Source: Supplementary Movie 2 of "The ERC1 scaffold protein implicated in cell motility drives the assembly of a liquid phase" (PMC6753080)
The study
ERC1 is a scaffold protein that works with partners such as liprin-α1 and LL5 in cell migration. Earlier work placed these proteins in plasma membrane-associated platforms near the edge of migrating cells. The authors use live imaging, photobleaching, electron microscopy and truncated proteins to study how ERC1 assemblies are organised and behave.

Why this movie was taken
It is a photobleaching (FRAP) experiment on one MDA-MB-231 human breast cancer cell migrating on fibronectin and expressing full-length ERC1 tagged with GFP. Single panel, greyscale; brighter signal means more unbleached GFP-ERC1. Laser scanning confocal imaging, 63x lens, at the basal membrane plane. The white circle in the first frame marks the area chosen for bleaching, on GFP-ERC1 assemblies near the leading edge. One frame every 2.7 s, 130 s in total (49 frames). No clock or scale bar is visible in the frames seen, and the exact frame of the bleach is not stated.

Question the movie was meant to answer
What happens to the GFP-ERC1 signal in the circled area after bleaching, and over what time, compared with the rest of the cell?

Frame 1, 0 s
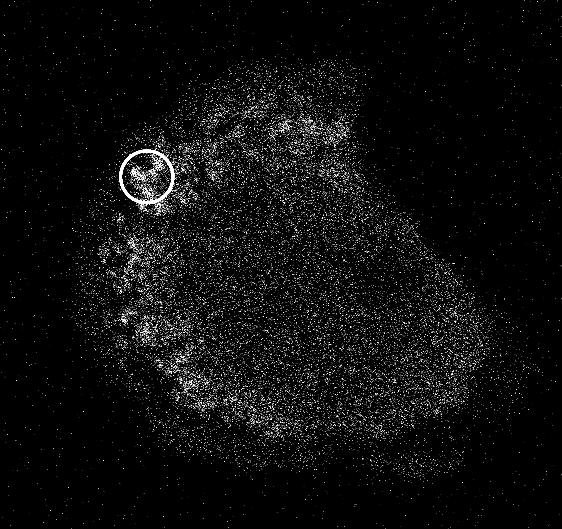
This MDA-MB-231 cell keeps GFP-ERC1 in two pools: patchy assemblies just behind its broad, curved front, and a dimmer, diffuse pool through the rest of the basal plane, probably mostly cytosolic. The patches form a discontinuous arc that follows the front a short way in from the cell margin, leaving a fainter, thin rim outside it that is probably lamella or lamellipodium. From earlier work, ERC1 is a long, largely coiled-coil scaffold that joins liprin-α1 and LL5 in membrane-associated platforms near the edge of migrating cells, where they promote protrusion and the turnover of integrin adhesions to substrates such as fibronectin. No partner or adhesion is labelled here, so the frame shows only where ERC1 gathers.

The circled assemblies still hold fluorescent ERC1, in a branched cluster at least as bright as its neighbours, so this looks like the pre-bleach state. Bleaching will destroy the fluorescence of GFP there without removing the protein, so any returning signal must come from unbleached ERC1 moving in. Fast return into the same pattern would suggest that molecules exchange between assemblies and the diffuse pool; a lasting dark patch would suggest a stably bound scaffold. The unbleached arc serves as the control for general fading and cell movement.

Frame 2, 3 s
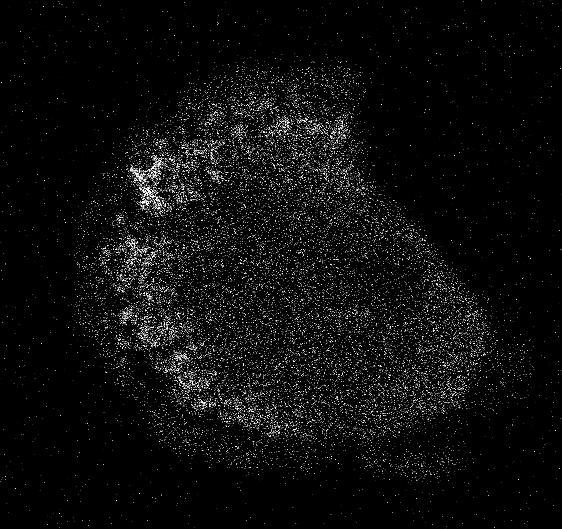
The circled ERC1 assembly has not been bleached yet. GFP-ERC1 still fills the branched cluster behind the front, at least as brightly as before, and the rest of the arc and the diffuse pool look unchanged. Bleaching followed by complete refilling within 2.7 s is very unlikely, so this serves as a second pre-bleach reference.

With the circle outline gone, the cluster shows as one Y-shaped assembly whose stem runs past the edge of the target area along the arc. The bleach should therefore hit the two arms and part of the stem, leaving fluorescent ERC1 right beside them as a possible source of recovery, along with the diffuse pool.

The assembly keeps its shape and place over this interval, and the cell margin does not visibly advance. That shows the platform is stable for a few seconds, but not whether its individual ERC1 molecules stay put, since steady exchange would look the same until some of them are bleached.

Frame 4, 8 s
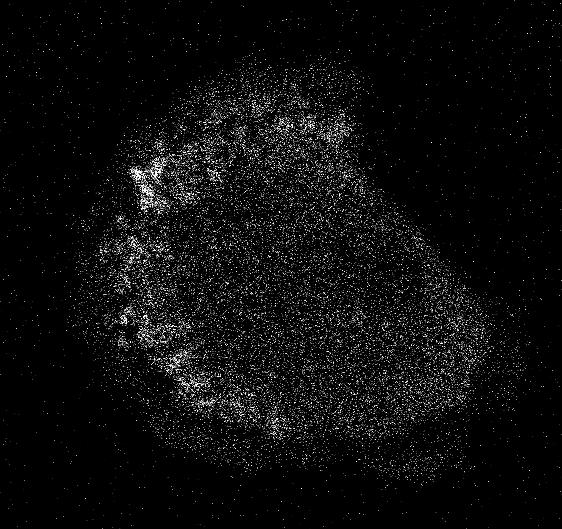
The circled ERC1 assembly is still unbleached at 8 s. Both arms and the stem of the Y kept their GFP-ERC1 signal throughout this interval, and nothing suggests a drop followed by recovery. The arms look slightly crisper now, but with so few photons per frame this is within the frame-to-frame flicker, so I would not read it as ERC1 being recruited or condensing.

What this adds is a longer baseline. Over about 8 s the platform holds its shape and place behind the front, the rest of the arc and the diffuse pool show no clear fading, and the cell margin makes no clear advance. Routine scanning is therefore costing little fluorescence, and a sudden loss confined to the circled area could be put down to the bleach rather than to general fading or the assembly drifting away. Whether individual ERC1 molecules are already exchanging within this steady pattern remains hidden.

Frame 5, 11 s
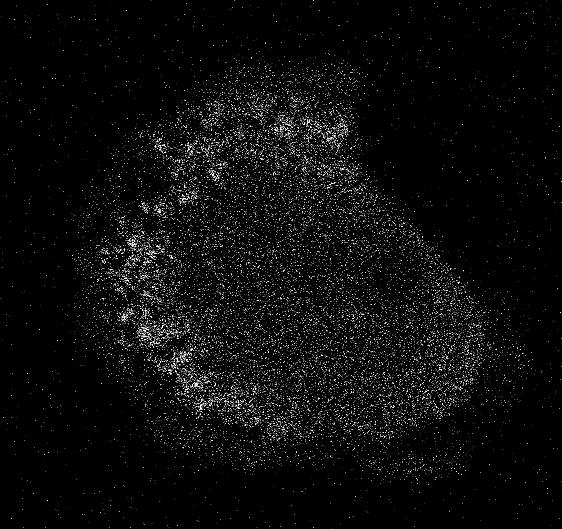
The bleach has now hit: between 8 and 11 s the circled assembly lost nearly all its visible GFP-ERC1. Both arms of the Y and most of its stem are gone, while the inner end of the stem survives as a few bright spots at the border of the dark area, as expected if it lay outside the target. Neighbouring patches, the rest of the arc and the cell margin stay in place without comparable loss, so this is local destruction of fluorescence, not ERC1 leaving, the platform dissolving or the cell retracting. The protein is presumably still there, unseen.

The sparse signal left inside the area could be GFP that escaped bleaching or diffuse ERC1 that has already entered; one frame cannot separate these. No recognisable Y has returned, so the assembly has not refilled by this first post-bleach view. Recovery can be timed from here, with fluorescent ERC1 available from both the adjoining stem and the diffuse pool.

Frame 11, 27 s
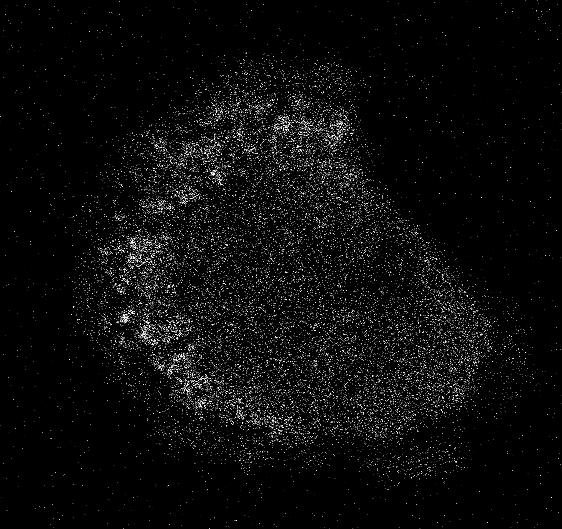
Unbleached GFP-ERC1 is now entering the bleached area. Its signal climbs steadily from the first frames after the bleach, from about 10% of the pre-bleach level at 11 s to about 28% by 27 s, so recovery is well under way within 16 s but far from complete. The area is still dimmer than the patches beside it. The two arms are hard to see in any one frame, yet averaging the last few hints that ERC1 is already returning most strongly along the old Y.

The surviving stem patches stay in place along the border and do not extend into the gap, and the centre of the area refills almost as early as the whole. The signal therefore probably comes from mobile ERC1 arriving from the diffuse pool rather than from a neighbouring assembly sliding in. A freely diffusing cytosolic protein would usually refill so small an area within seconds. A slower rise would fit ERC1 that moves as large complexes or exchanges with bleached molecules still bound in the assembly; these frames cannot separate the two. The unbleached arc and the cell margin hold their positions, so cell movement does not explain the refilling.

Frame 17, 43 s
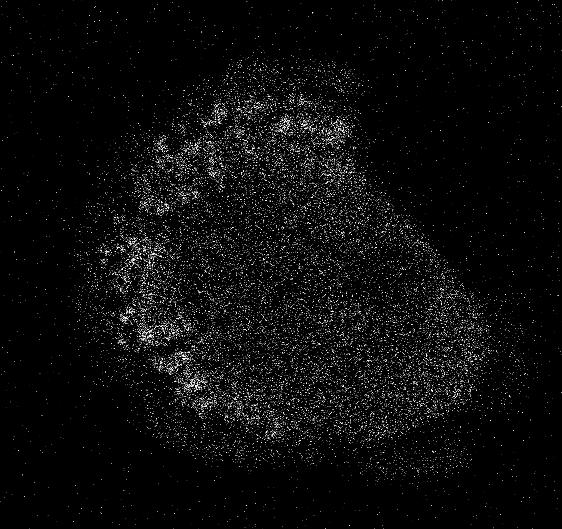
Unbleached ERC1 is now building back into assemblies within the bleached area, not just spreading evenly through it. By 43 s, about 32 s after the first post-bleach view, its signal has climbed from about 28% to about 39% of the pre-bleach level and has gathered into patches and short bands. Averaged over several frames, the gain is strongest where the arms and stem of the Y had been.

This patterned return suggests that incoming ERC1 is retained at binding sites, since refilling by diffuse protein alone should leave the area more uniform. The likeliest explanation is exchange: bleached molecules leave and fluorescent ones replace them while the platform persists in its old shape. An assembly built afresh would have little reason to follow the old outline. The surrounding arc keeps its general layout and the margin shows no clear advance, arguing against wholesale sliding of neighbouring patches. Recovery is substantial but less than half complete, and whether it has levelled off cannot be judged yet.

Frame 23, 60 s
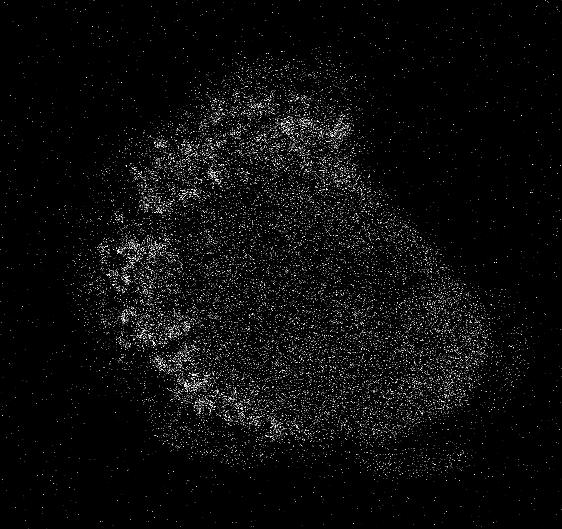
The return of ERC1 slows from 43 to 60 s. About 49 s after the first post-bleach view, the bleached area has reached only about 42% of its pre-bleach signal, up from about 39%, a gain barely above the frame-to-frame noise. Its patches and short bands stay where they were, and they match the old arms and stem more clearly than before. Single patches brighten and dim between frames, so I would not call any of them new assembly.

The quick phase of recovery therefore came before about 43 s. Slowing fits exchange at a limited set of binding sites, perhaps with a faster diffuse pool filling first and more tightly held ERC1 turning over later. Patches persisting in the same places strengthen the case for retention over passing diffusion. With more than half of the signal still missing, many bleached molecules probably remain bound, and these few frames cannot tell a true plateau from a slow continuing exchange. The unbleached arc keeps its layout and its brightness over this interval, so general bleaching does not explain the slowdown.

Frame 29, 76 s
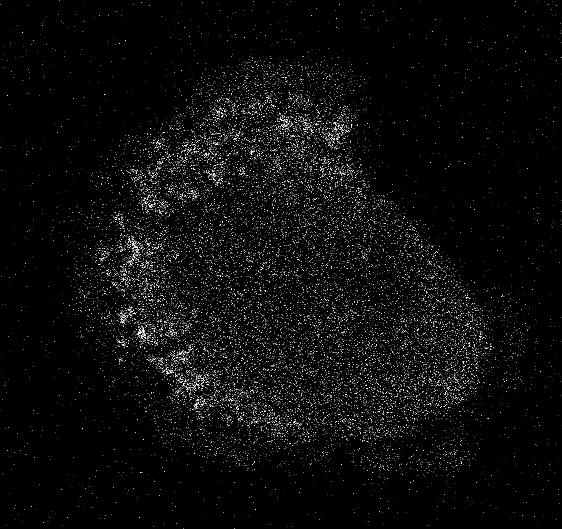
ERC1 keeps returning slowly to the bleached assemblies: from 60 to 76 s, 49 to 65 s after the first post-bleach view, their signal rises from about 42% to about 47% of the pre-bleach level. The gain is too small to see between single frames but stands out when several are averaged. The patches and short bands stay in the same places, along the arms and stem of the old Y. The band toward the cell margin looks more joined in some frames and more broken in others, which is flicker.

This weakens the idea of a plateau at 60 s. Exchange is probably still replacing bleached molecules, only more slowly than in the first half minute, as expected if some ERC1 is held more tightly than the rest. The unbleached patches farther along the arc flicker in shape to a similar degree while holding their positions, and the margin makes no clear advance. The platforms therefore keep their form while close to half of their fluorescence has been renewed.

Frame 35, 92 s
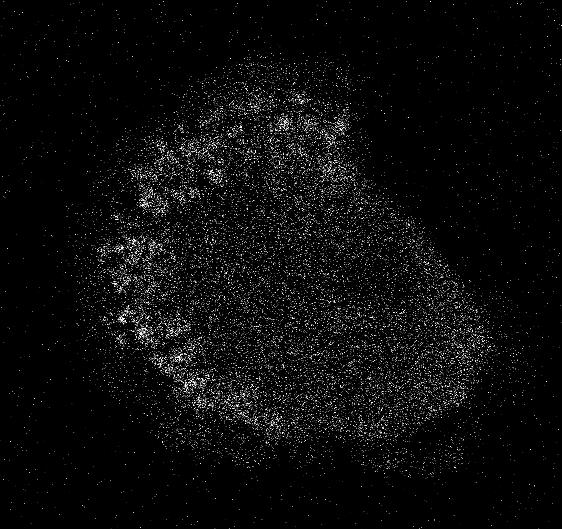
The refilled ERC1 assemblies change little from 76 to 92 s, 65 to 81 s after the first post-bleach view. Their signal edges from about 47% to about 50% of the pre-bleach level, a step that alone is within the noise but continues the slow rise since 60 s. Patches and short bands hold their positions along the old Y. Some look more compact or better joined at 92 s, but similar shifts come and go between neighbouring frames, in the unbleached arc too, so I would not read them as new assembly.

Slow exchange that is still going on explains this better than a finished recovery. About half of the signal is still missing, which leaves room for ERC1 that stays bound for minutes, or for a fraction that does not exchange at all. The likeliest picture remains a platform that keeps its place while its molecules come and go at different rates. The unbleached arc has faded slightly, by less than a tenth since the start, which hides a little of the true return, and the margin makes no clear advance.

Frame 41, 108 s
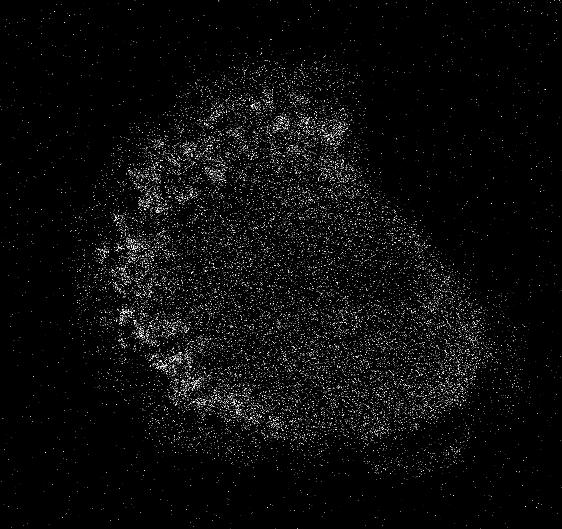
ERC1 goes on returning slowly: from 92 to 108 s, 81 to 97 s after the first post-bleach view, the bleached assemblies rise from about 50% to about 53% of their pre-bleach signal, while patches and short bands stay in place. A small patch close to the margin, in a gap between two groups of the arc, is clearer at 108 s, but it was already there before the bleach and brightens and dims during the interval, so it is not a new assembly.

Fluorescent arrivals therefore still outnumber departures, which means that some bleached ERC1 was still bound a minute and a half after the bleach and is only now being replaced. Sites on the membrane-associated platform, perhaps including partners such as liprin-α1 and LL5, probably keep the assemblies where they are. Neither protein is labelled, so that anchor is a guess. The arc and margin hold their general layout, so the platforms barely move while about half of their fluorescence is renewed.

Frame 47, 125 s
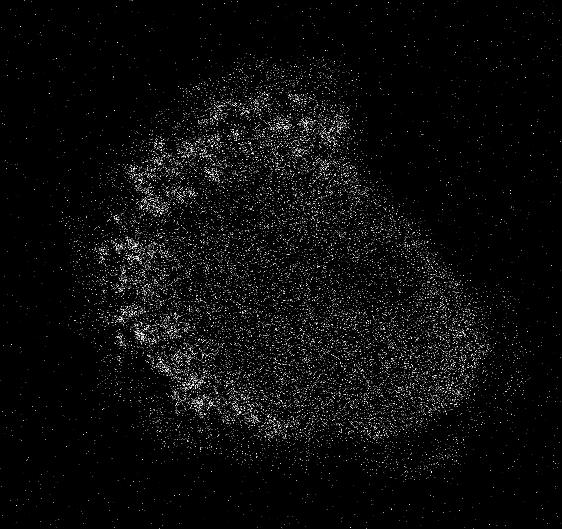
The bleached assemblies gain a little more ERC1 from 108 to 125 s, 97 to 114 s after the first post-bleach view, reaching a little under 60% of their pre-bleach signal. Patches and short bands keep their places behind the front. Some look more compact at 125 s, but neighbouring frames differ by as much, in the unbleached arc too. The small patch near the margin, in the gap between two groups, is still present and shows no lasting growth.

Taken together, the movie shows a local loss to about a tenth of the signal, a quick partial return in the first half minute, then a slower rise that has not stopped. ERC1 returned to the arms and stem of the original Y, so the layout of the platform outlived the molecules that were replaced. The best reading is a lasting platform whose ERC1 exchanges with a mobile pool, part of it within tens of seconds and part over minutes, so ERC1 is probably held by reversible binding and not locked into a rigid scaffold. A bound fraction that never exchanges could still exist, since recovery is not finished.

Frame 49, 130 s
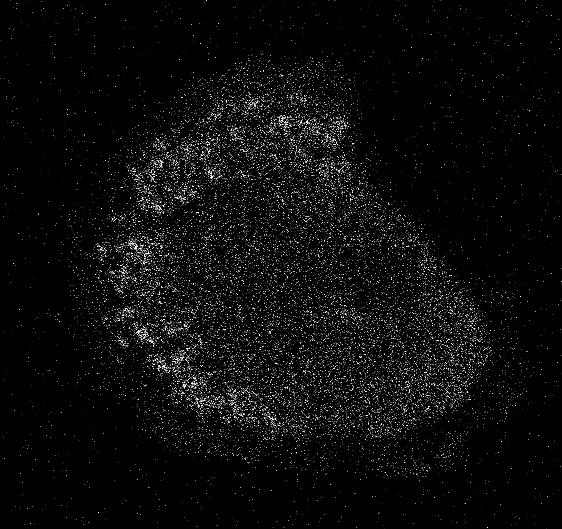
The bleached assemblies end the movie with a little under 60% of their pre-bleach ERC1 signal. Over the last 5 s, to 119 s after the first post-bleach view, nothing changes beyond flicker, but so short a stretch could not show a rise as slow as the preceding one, so this is no evidence of a plateau. Individual patches look tighter or looser from one frame to the next, as do those in the unbleached arc, which shows no new assembly or dispersal.

The end state fits a persistent platform whose ERC1 probably keeps exchanging with a mobile pool, with part of it still bleached. The margin makes no clear advance, which is unsurprising over about two minutes, since cells of this type usually crawl slowly. The movie therefore shows that ERC1 signal can return much faster than the front visibly moves, but not whether that exchange helps the platform to be rebuilt as the cell advances.

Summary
ERC1 in this MDA-MB-231 cell gathers in patches that form a broken arc just behind the front, above a dimmer diffuse pool. From 0 to 8 s the circled assembly, roughly Y-shaped, held steady. By 11 s its GFP-ERC1 signal was down to about 10%, while neighbouring patches and the margin stayed in place, so fluorescence was destroyed locally but the platform did not visibly dissolve. Unbleached ERC1 returned quickly at first, to about 28% of the pre-bleach level at 27 s and 39% at 43 s. It then rose more slowly, to about 42% at 60 s, 50% at 92 s and a little under 60% at 130 s, with no plateau. The signal came back along the arms and stem of the original Y. The likeliest mechanism is a persistent platform whose ERC1 binds reversibly and exchanges with a mobile pool, some of it within tens of seconds and some over minutes, while the front barely moves.

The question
GFP-ERC1 fluorescence in the circled area drops by about nine tenths between 8 and 11 s, then returns over tens of seconds to minutes. Half of the return seen in the movie is made by about 24 s after the first post-bleach view, and the signal is still rising slowly at the end. Over the same time the unbleached arc keeps its layout and fades by about a tenth, so the loss and return are local; the levels given are corrected for that fading. The movie answers the question well for one cell, but it ends too early to fix a final mobile fraction, and the brightest parts of the Y were clipped before the bleach, so true recovery may be somewhat lower. The values resemble GFP-ERC1 around invadosomes, which recovered to about 70% with a half-time of 40 s [PMC5773524].

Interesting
First, ERC1 returns to the arm and stem positions it held before bleaching, and far better than chance rotations of the same shape would match. Sites that outlast individual molecules, perhaps liprin-α1 or LL5, may template the assembly. I am fairly sure of the pattern and unsure of the anchor. Repeating this with a partner labelled or depleted would test it.

Second, recovery has a fast and a slow part, and even the fast part takes longer than expected for free cytosolic diffusion. A diffuse pool plus bound ERC1 that turns over slowly would explain both. In pancreatic islet cells endogenous ELKS, the same protein, exchanges by binding to low-mobility scaffolds, with a slow half-time near 5 min, whereas overexpressed ELKS can form condensates that recover fast [PMC8918791]. This movie cannot tell scaffold binding from exchange with a liquid-like assembly. The centre refilling almost as early as the whole area argues against slow spreading from the neighbours. A longer recording, varied bleach-spot sizes and bleaching half of one patch would help.

Third, narrow dim gaps persist between patches of the arc throughout the movie. They may mark adhesions, since these platforms are thought to assemble around focal adhesions [PMC5034239]. My confidence is low; co-imaging paxillin would test it.

